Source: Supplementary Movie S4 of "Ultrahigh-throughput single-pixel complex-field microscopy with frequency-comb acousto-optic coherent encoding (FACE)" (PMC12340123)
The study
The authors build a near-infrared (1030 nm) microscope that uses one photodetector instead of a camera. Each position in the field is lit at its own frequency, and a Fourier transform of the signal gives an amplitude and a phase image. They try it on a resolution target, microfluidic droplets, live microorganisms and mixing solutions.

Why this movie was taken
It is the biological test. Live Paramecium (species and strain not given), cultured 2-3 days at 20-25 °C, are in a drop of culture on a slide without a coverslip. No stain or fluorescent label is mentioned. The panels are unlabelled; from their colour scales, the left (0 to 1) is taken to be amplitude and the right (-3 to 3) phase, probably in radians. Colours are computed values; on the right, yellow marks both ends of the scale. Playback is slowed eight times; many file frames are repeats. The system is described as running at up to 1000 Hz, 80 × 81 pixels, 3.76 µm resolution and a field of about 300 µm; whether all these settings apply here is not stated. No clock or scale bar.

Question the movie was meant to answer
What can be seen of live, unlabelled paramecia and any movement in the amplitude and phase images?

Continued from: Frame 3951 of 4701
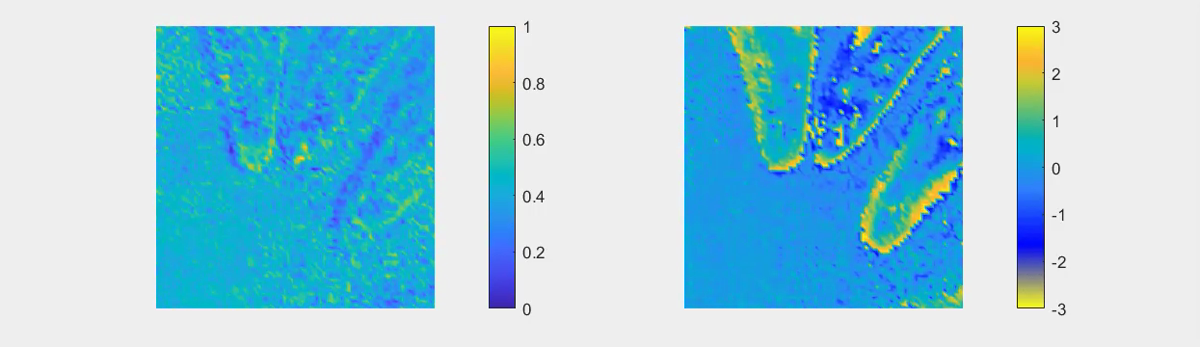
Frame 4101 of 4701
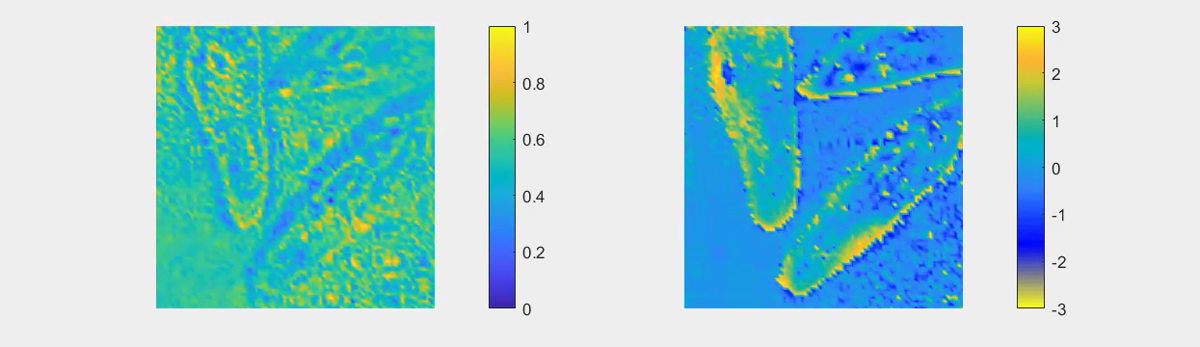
The slowed paramecium probably restores its forward ciliary beat. It barely creeps through most of the interval, then its rounded end surges forward in the last step, bringing granule-rich cytoplasm into view behind the smooth tip. Its companions hardly move in that step, so a recording gap is an unlikely cause. The switch fits quieted cilia becoming active again, though neither the cilia nor any surface is visible.

The reacting cell does swim forward, supporting a completed avoiding reaction. Its rounded end leads while its axis tilts toward level, then it stalls before the surging neighbour closes in. The thick phase strip along one flank persists, giving no sign of strong rolling; fewer cilia driving it, or contact with the slide, could explain the stall.

The inclusion-filled cell pivots until nearly crosswise, its tip drawing back along the neighbour's flank. An avoiding turn or mechanical levering could do this. Its departure from beside the neighbour's tip precedes the surge, but a causal link is only a guess.

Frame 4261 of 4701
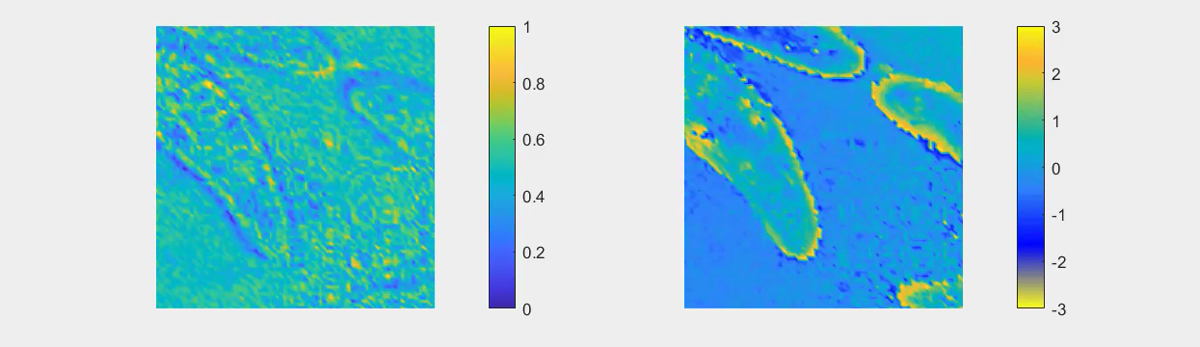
The reacting paramecium turns its stall into another probable avoiding reaction. As the neighbour's rounded end creeps a little closer, the reacting cell draws back, blunt end last. Its body pivots smoothly through level to the opposite lean, fitting calcium-driven ciliary reversal overlapping with a turn. Contact between the tips could have triggered it, but none is resolved. Its thick phase strip stays on the same flank, so the turn involves little rolling.

The neighbour's surge proves short-lived, weakening my suggestion that it had resumed forward swimming. After a small advance its tip stays almost fixed while the body behind tilts around it, as if the tip were held or its cilia quieted.

The inclusion-filled cell pivots past level, then slides lengthwise across this tilting body until its opposite, rounded end appears. It may pass at a different depth or lever the body aside. Because that rounded end trails, this cell could be backing, but its polarity is uncertain. Another cell's edge enters late at the lower corner.

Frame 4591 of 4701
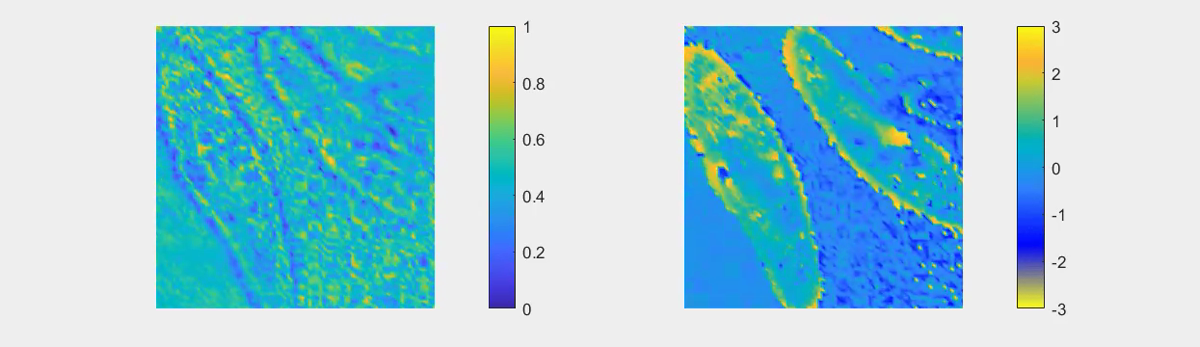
The reacting paramecium resumes its forward ciliary beat, probably completing its second avoiding reaction. Its blunt end leads out of view on a steeper heading while the thick phase strip on its flank slides after it, so the beat reverses and recovers with little rolling. The inclusion-filled cell also leaves, rounded end last, its polarity still unsettled.

The lower cell swings without a break from nearly level through upright to the opposite lean. Its rounded end comes into view and leads out again, and a large inclusion follows it in, so this is the oblique cell now lying beside the slowed one. It then shifts partly sideways and its rounded end reappears, probably the start of backing.

The slowed cell stays almost fixed for about 290 file frames, then surges about a quarter of its visible length near the end, its inclusions carried along. This second start after a stall suggests intermittent ciliary drive or release from a surface hold rather than lasting quiescence. The stall also gives the clearest view of the cytoplasm: while the tip is still, paired inclusions shift by no more than about one resolution element, so any streaming there is very slow.

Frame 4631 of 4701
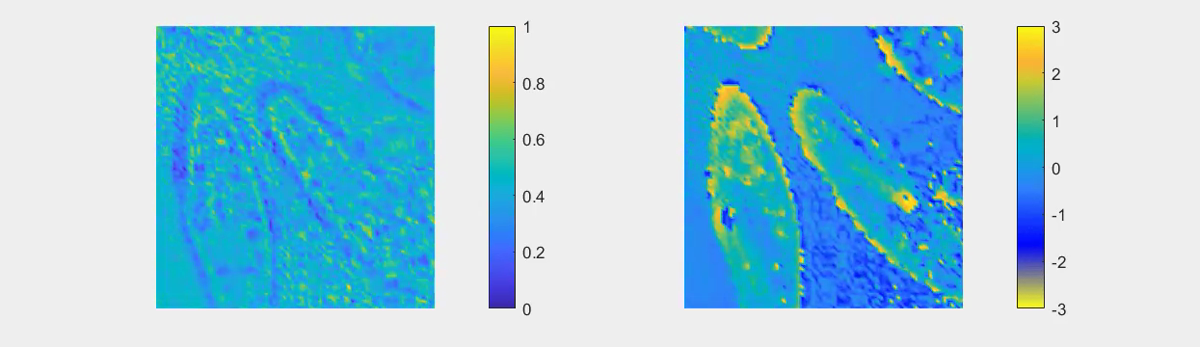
The slowed paramecium keeps up its surge, so its cilia have probably stayed active longer than after its first start. The smooth, rounded tip leads out of view while the granule-rich opposite end follows, narrower, fitting a forward swim with the tail behind. The cell's axis swings toward upright, a curved path.

The oblique cell's rounded end draws steadily back. If that end is its front, this could be ciliary reversal, yet the body shifts partly across its own axis with almost no turning, so simple backing does not explain it fully. The large inclusion stays nearly the same distance from the tip, again without visible streaming.

The cell in the far corner and a newly entering rounded end move roughly the same way. Fluid flow or stage drift could therefore contribute, and no clear stationary particle is available to exclude it. The two main cells shift by different amounts and only one rotates, so drift alone is insufficient.

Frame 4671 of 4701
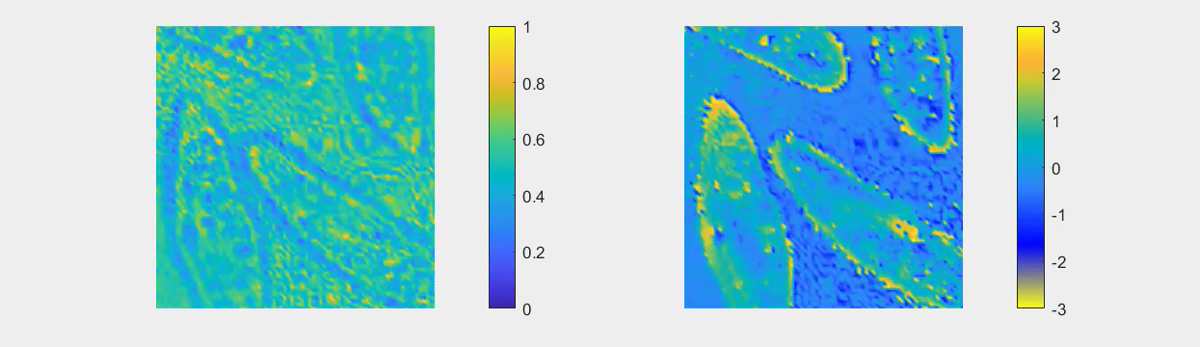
The oblique paramecium now turns as well as withdrawing, which strengthens the idea of an avoiding reaction: calcium-driven ciliary reversal followed by a turn. Its rounded end draws back while swinging toward the neighbour's flank, so the axis levels slightly. The end travels farther than the large inclusion, as expected if the body pivots. The inclusion stays roughly the same distance from that end, with no streaming detected, while the strip of altered phase there thins, perhaps from partial rolling.

The surging cell has slowed again. Its granule-rich tail creeps away and slightly sideways, so its ciliary drive has probably weakened, though the approaching neighbour could be nudging it.

Another cell swims in lengthwise, rounded end first, at a steady pace. The far-corner cell swings steeper and brings its own rounded end into view, more like pivoting than straight swimming. With the entering cell crossing the others' sideways movement and different cells rotating, shared flow or drift is now a weaker explanation, though a small contribution remains possible.

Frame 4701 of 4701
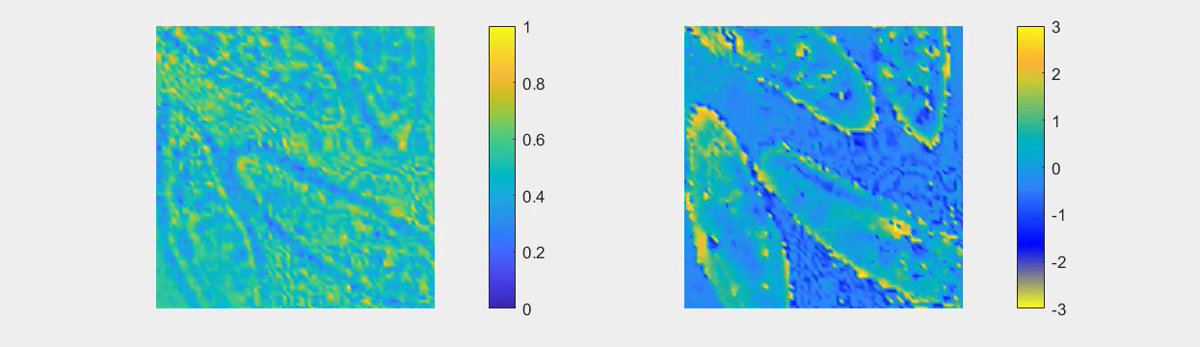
The oblique paramecium keeps turning as it draws back, fitting the late, pivoting part of a probable avoiding reaction; the movie ends before any forward recovery. Its rounded end travels farther than its large inclusion, so the axis levels further and the gap to the neighbour's flank nearly closes. The dense inclusion again rides with the body. The formerly surging cell only creeps away, so its ciliary drive stays weak or the closing neighbour nudges it.

The entering cell keeps a steady forward beat, rounded end leading, and its inclusions, including a large cluster now entering behind, move with it without visible streaming. It closes on the far-corner cell without either clearly reversing. That cell's end now looks tapered rather than rounded, so my earlier reading of it was premature: rolling or tilting could change its outline, and its polarity is uncertain.

To the end, the images resolve whole-cell swimming, turning and carried inclusions, while the cilia and calcium changes behind them remain inferred.

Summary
In paramecia generally, beating cilia drive the whole cell. Calcium entry reverses the beat, and as calcium is cleared the cell turns and swims forward again (PMC9946239). This movie fits repeated cycles of that behaviour, though neither cilia nor calcium are seen. There is no clock, so times are file frames.

Cells first swim nearly side by side, then back up (by frame 251). One withdraws, swings nearly crosswise and advances on a new heading (251–801). An inclusion-filled cell gives a complete, unbroken sequence of backing, turning and leaving forward (about 985–1217). Others give similar partial or fuller sequences (1537–1809, 2111–2771, 3073–3377, 3401–3951 and 4097–4353), although exits sometimes blur identity. One retreat is several times faster than the advance before it (3073–3137). Between these, cells glide forward on curved paths, especially at 1821–2111. From about 2850 one cell mostly stalls, with surges near 4073–4113 and from about 4561 to 4631. At the end another cell is still withdrawing and turning. Throughout, dense inclusions, probably food vacuoles, crystals or other granules, travel with their cells, and no streaming is detected.

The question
Partly answered. Whole-cell movement is clear: live, unlabelled paramecia advance, retreat, pivot and pass one another (frames 251–801, 2111–2441, 3361–4261). Phase generally shows the cell margin, tapered or rounded ends and compact inclusions best (frames 1, 1001, 2201); amplitude shows margins and some internal texture, but weakly in places (frame 2201). Phase wrapping prevents reading thickness directly. Cilia, named organelles and streaming are not resolved, and polarity and identity sometimes stay uncertain because cells are cut off or overlap. Drift or uniform flow cannot explain the main movements, because neighbours move in opposite directions at once (145–257); the one unmoving spot is probably a mark on the slide or optics and says nothing about flow, while free specks do drift (2049–2265, 3281–3409). Reversal and its triggers are inferred from body movement.

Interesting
Intermittent stalling: one rounded-ended cell barely moves while neighbours swim, then surges twice (about 2850–4631). Paramecia can stall on fibrous material or coated glass, with most cilia quieted (PMC8208649), but a physical hold is also possible. The stall is certain, its cause is not. Imaging cilia and cell–slide distance, on adhesive and non-adhesive slides, would test this.

Close passage often without reversal: cells pass or overlap without backing (681, 1921, 3951), while some retreats coincide with close neighbours (1553, 2305). This may be ordinary: in P. tetraurelia only about 10% of contacts with pillars triggered an avoiding reaction, and reversals also occur spontaneously (PMC10206458). Confidence is low here, because contact is unresolved. Depth-resolved imaging with a calcium reporter, controlled touches and reversal-deficient pawn mutants would test it.

Inclusions carried through turns: their spacing stays nearly constant during reversal and pivoting (1441, 2201), and in the stalled cell paired inclusions shift by no more than about one resolution element over nearly 300 file frames (4273–4561). So body movement does not visibly stir the contents. I am fairly sure of this over these short runs, but slow streaming could be missed. Tracking labelled food vacuoles for longer in restrained cells would test it.

